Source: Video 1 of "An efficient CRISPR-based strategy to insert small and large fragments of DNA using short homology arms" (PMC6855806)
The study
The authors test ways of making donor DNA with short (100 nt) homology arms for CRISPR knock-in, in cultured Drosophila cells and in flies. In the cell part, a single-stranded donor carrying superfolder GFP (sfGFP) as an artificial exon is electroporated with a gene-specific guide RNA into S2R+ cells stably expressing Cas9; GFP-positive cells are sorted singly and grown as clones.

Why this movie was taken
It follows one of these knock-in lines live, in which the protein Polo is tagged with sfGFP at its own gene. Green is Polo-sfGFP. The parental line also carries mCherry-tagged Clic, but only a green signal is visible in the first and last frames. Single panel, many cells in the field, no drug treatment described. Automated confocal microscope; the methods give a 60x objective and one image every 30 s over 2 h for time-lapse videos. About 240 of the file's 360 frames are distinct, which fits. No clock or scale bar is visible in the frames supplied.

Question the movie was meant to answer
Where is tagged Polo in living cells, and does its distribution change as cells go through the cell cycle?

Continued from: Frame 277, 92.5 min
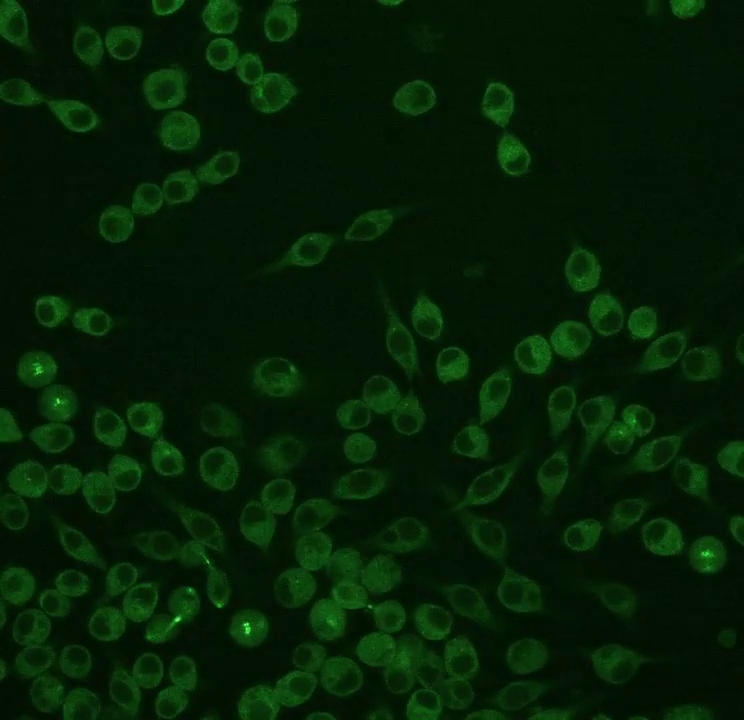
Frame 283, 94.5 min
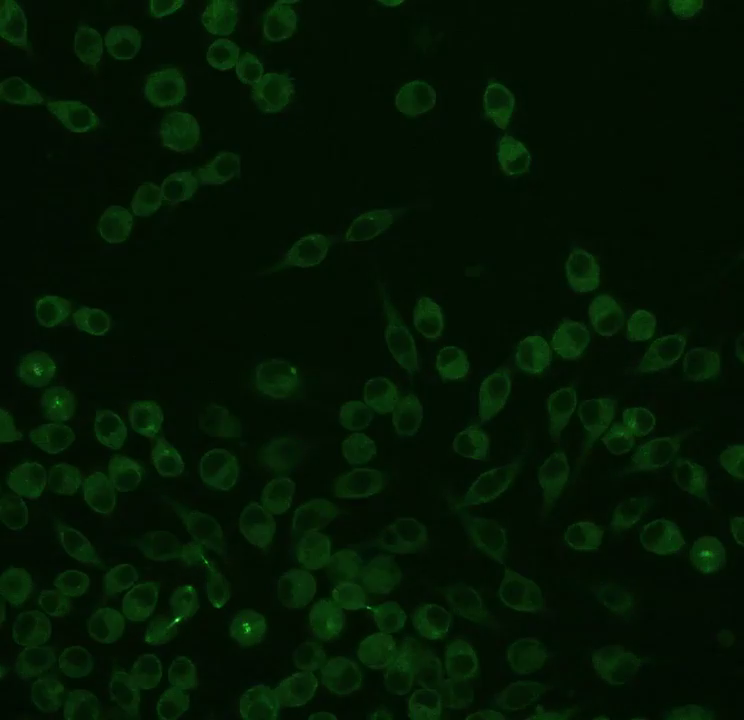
The newest division is maturing its bridge, with no new stage reached in these two minutes. Polo along the rod becomes thinner and is increasingly concentrated in a short bright focus between the daughters, with a weaker tail extending into one of them. This is probably the central-spindle bundle being compacted into a midbody, as in the earlier divisions. One daughter keeps its distal spot, probably a centrosome, so Polo docking there outlasts furrowing.

The mitotic neighbour's foci shift from a neat bar to a less regular cluster but stay together at the cell centre. Spindle forces probably still jostle attached kinetochores, though a small tilt would look similar. The other mitotic cells also keep central foci, so none shows anaphase.

The older bridge again has a compact spot within its streak, favouring tilt or focus over abscission for its earlier weakening. Cytoplasm dims across cells of every stage together, which points to an optical change rather than Polo loss.

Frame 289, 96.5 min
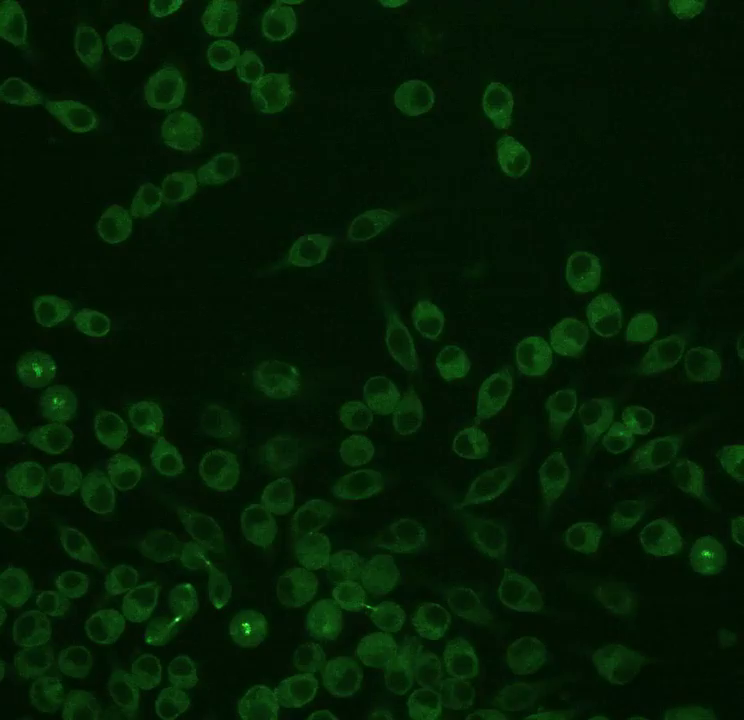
No mitotic cell changes stage in these two minutes; the system is holding Polo at sites already established. In the newest division, Polo stays concentrated in a compact focus between the daughters, with a faint tail along the bridge, so the probable midbody is neither lost nor visibly severed. Polo spots are recognisable at the far ends of both daughters, extending the last note, which mentioned only one. They probably mark the two centrosomes, where some docking sites persist while the bridge matures. The older bridges also keep their spots.

The mitotic neighbour's foci change arrangement slightly but remain one central cluster, and the other brightly marked mitotic cells likewise show no separation into two sets. Their kinetochores are probably still being moved by the spindle before anaphase. Cytoplasm dims and then brightens in interphase and mitotic cells together, so this is an optical fluctuation rather than Polo turnover.

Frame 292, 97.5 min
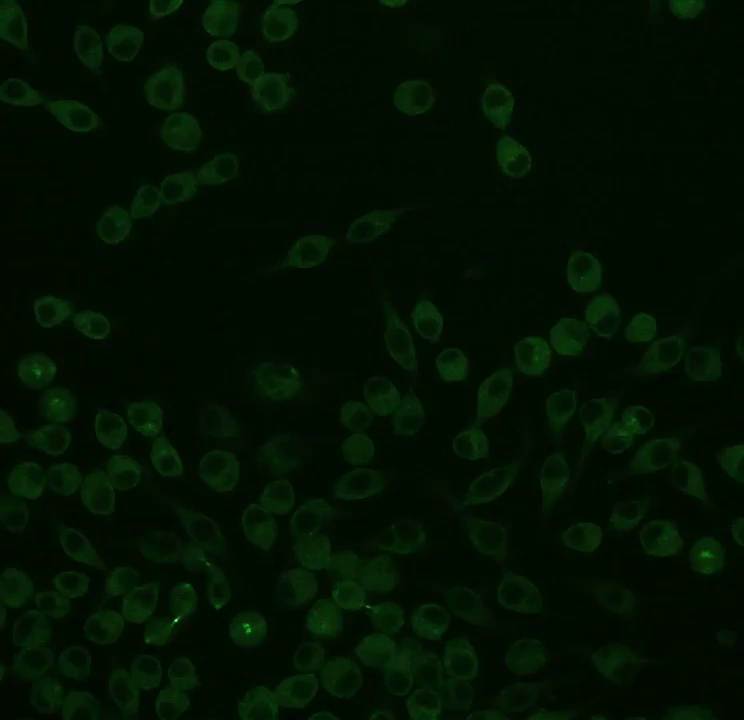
The system does not visibly change stage in this minute. The mitotic neighbour beside the newest division keeps its Polo foci in one central cluster, flanked by faint spots toward opposite sides that are probably spindle poles. This is compatible with a bipolar spindle still before anaphase. The other mitotic cells also keep central foci without separating them.

The newest division retains its bright probable midbody focus and Polo spots at both daughters' far ends, and the two older bridges still carry weaker spots, so no abscission is visible. Cytoplasm in interphase and mitotic cells and the cell-free background all dim by about a third together, so this is image scaling rather than Polo loss. Small spots beside the nucleus in a few interphase cells stand out more against the darker cytoplasm and are not yet evidence of new centrosomal recruitment or mitotic entry.

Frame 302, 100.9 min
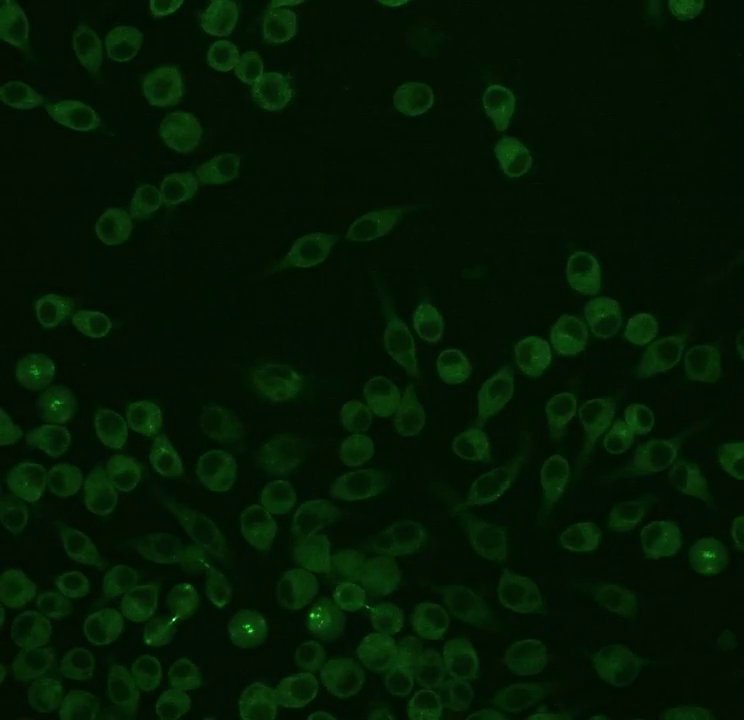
Another cell is probably entering mitosis: the rounded cell touching a daughter of an older bridge concentrates Polo from a diffuse state into a cluster of dots within about three minutes. Its signal is nearly even at 97.5 min, faint spots appear by 98.5 min, a brighter off-centre patch fills in by 99.2 to 99.9 min, and several separate foci stand out by 100.9 min. Patch before dots resembles the earlier prophase cells, so Polo is probably entering the nuclear region and then docking at kinetochores, perhaps with a centrosome among the brightest spots, as Cdk1 and other mitotic kinases create binding sites. The cell had a clear dark nucleus with bright spots beside it until about 92 min, which then faded as the cell rounded, so this is a true interphase-to-mitosis change rather than a mitotic nucleus drifting into focus. Adjacent cells show no comparable change.

The mitotic neighbour of the newest division and the other brightly marked mitotic cells keep their foci together, so none shows anaphase. The newest bridge retains its probable midbody spot, without visible severing.

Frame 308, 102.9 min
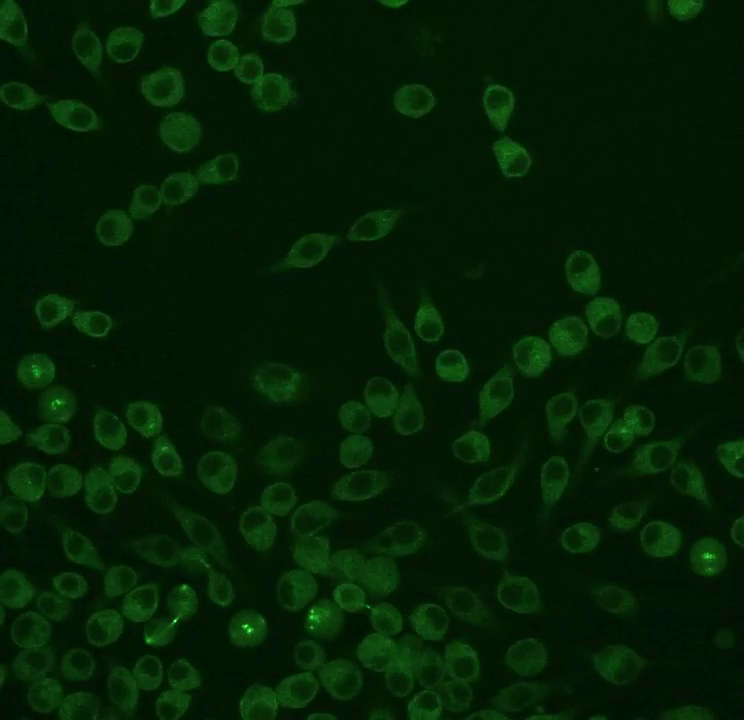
The newly marked cell touching the older bridge's daughter keeps its Polo in separate foci, which supports mitotic entry over a brief change in focus. Its dots persist for these two minutes but rearrange, from a few bright points in a hazy patch to a looser group of smaller dots nearer one side of the cell, with no dark nucleus visible. This fits early prometaphase, with Polo docked at kinetochores that microtubules are beginning to capture and move. The off-centre position suggests that the chromosomes have not yet congressed, although a tilted view could also produce it.

The mitotic neighbour of the newest division still holds one central cluster between faint probable spindle poles, and the other mitotic cells show no separation into two sets, so none has started anaphase. The newest bridge keeps its probable midbody focus and both distal spots; it remains unsevered, as do the older bridges that still carry Polo.

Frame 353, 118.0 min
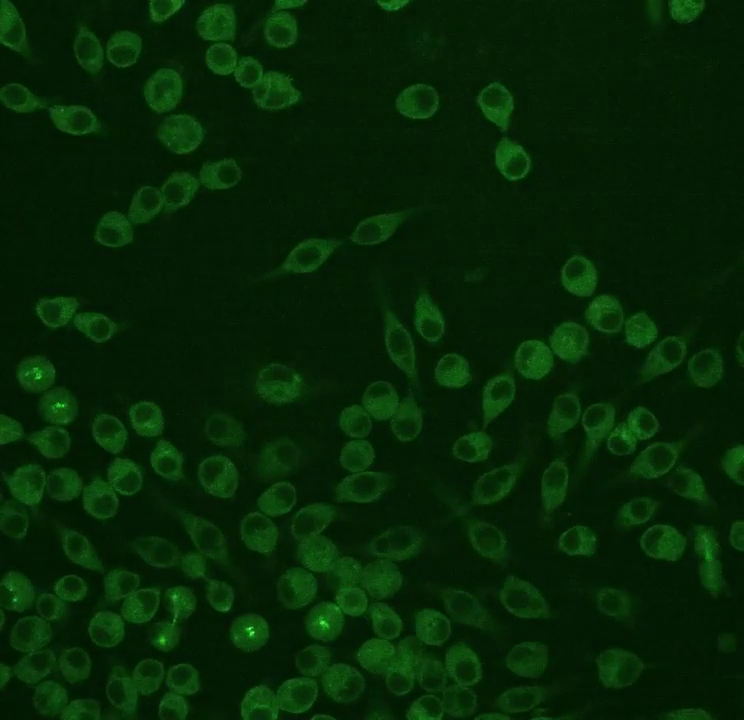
The far-right cell finally enters anaphase and begins to divide, roughly 95 minutes after its first mitotic signs, so this too was a delay, not an arrest. Its central Polo group holds until about 106 min, stretches toward both poles by 108 min, and is two sets by 108.6 min. One set gathers into a patch at a pole by 110.6 min, and the lengthened cell has Polo at both ends by 113 min. Polo then appears at the midzone from about 114.5 min, and a waist forms across it by 116 min, still before bridge formation at 118 min. Checkpoint release probably let cyclin B and securin be destroyed, freeing Polo to relocate to the central spindle.

The newly mitotic cell's scattered foci form an elongated array, then a compact central cluster by 115 to 118 min, consistent with chromosome congression. The mitotic cell between it and the newest division stays unsplit.

The newest division's midbody signal weakens while its daughters round up. The bridge beside the newly mitotic cell loses its Polo spot by about 108 to 110 min, and its twin division's bridge by about 111 to 114 min, perhaps through midbody release or focus; severing is not shown. A cell at the left edge gains one and then two bright spots at the border of its dark nucleus, probably centrosomes in a cell possibly preparing for mitosis.

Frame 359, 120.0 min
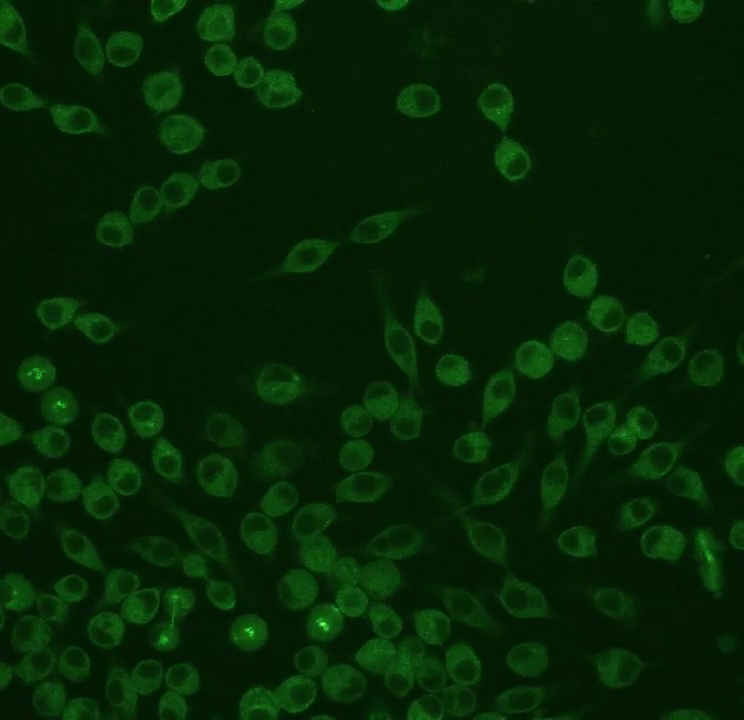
In these last two minutes no cell changes stage, so Polo is being held at sites already occupied. The two touching mitotic cells and the two lower down keep their foci as single central clusters; individual dots rearrange without splitting into two sets. Their kinetochores are probably still being jostled by microtubules before anaphase. The lower daughter pair stays joined by a thin Polo rod, with a spot in each daughter, probably a centrosome; the bridge is intact.

The left-edge cell's two spots weaken and spread but still stand above its cytoplasm at the border of a nucleus that remains dark. They are probably centrosomes, and mitotic entry stays possible but unproven. The slender right-hand cell is the far-right divider: it keeps a bright midzone streak that now runs into one daughter, while its waist becomes harder to see, so cytokinesis has begun but is unfinished when the movie ends.

Across the movie, Polo's cytoplasm-to-kinetochore, pole and midzone cycle recurs in unsynchronised cells, as expected of a functional native-locus tag, though function was not tested here.

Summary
Polo behaves as a kinase that relocates as mitotic phosphorylation creates and removes its docking sites. In most S2R+ cells, Polo stays cytoplasmic and largely outside the nucleus. Cells entering mitosis (several from about 9 to 24 min, another from 47 to 54 min and one from 98 to 101 min) gather Polo into the nuclear region and then into dots and stronger spots, probably kinetochores and centrosomes. Foci then cluster as chromosomes probably align. In five cells they split or move poleward (about 15.5, 44, 44, 75 and 108 min). About 6 to 8 min later Polo reappears across the waist, and in the first four furrowing packs it into a bridge, probably the central spindle becoming a midbody. Both daughters of the first division have dark nuclei again by about 57 min. The far-right cell has a midzone and a waist from about 115 min but has not formed a bridge at 120 min. Field-wide brightness changes affect the cell-free background as well and are image scaling, not Polo turnover.

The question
Polo's distribution changes with cell-cycle stage: cytoplasmic in interphase, in nuclear and central foci with polar spots in early mitosis, at both ends in anaphase, then at the division site and bridge. The movie shows the redistribution clearly, but identifies the structures only partly, because no DNA, centrosome, kinetochore or microtubule marker is visible. Frame 33.2 min shows foci and bridge together in different cells; 11.4 to 18.1 min show entry and the first splitting, 75.5 to 77 min the clearest two-sided separation, and 83.5 to 96.5 min the midzone becoming a bridge. The same order was described in Drosophila S2 cells carrying a Polo::GFP transgene (PMC1894651), so the tag seems to follow normal Polo, but its function was not tested.

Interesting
1. Mitotic duration is long and varied. The first prophase cell stays unsplit from about 11 to 120 min and one near the first division from about 22 to 120 min, while another waits about an hour and a fourth about 95 min before dividing; in S2 cells nuclear Polo peaked about 36 min before anaphase (PMC1894651). Persistent checkpoint signalling, light damage or a partly impaired tag could explain this. The delay is fairly certain, its cause unknown. Compare light doses and untagged cells carrying a histone marker, then deplete Mad2.

2. Polo seems to enter the nucleus before the envelope fully opens: in two cells dots appear while the nucleus is still partly dark, and in one the region then outshines the cytoplasm. Other fly work reports nuclear entry before envelope breakdown, delayed by Aurora B inhibition (PMC5700101). Good confidence; image with lamin and a nuclear-import reporter to time it in this line.

3. Polo at the bridge lasts tens of minutes and then fades with no visible cut. The first division's spot is bright for about 30 min and faint by 60 to 70 min; the two later, nearly simultaneous divisions lose theirs about an hour after furrowing. One of these vanished for half an hour and returned, so tilt can mimic release. Whether Polo release is coupled to abscission is open. Low to moderate confidence; use z-stacks with Pavarotti and membrane markers, and photobleach one daughter to test cytoplasmic continuity.

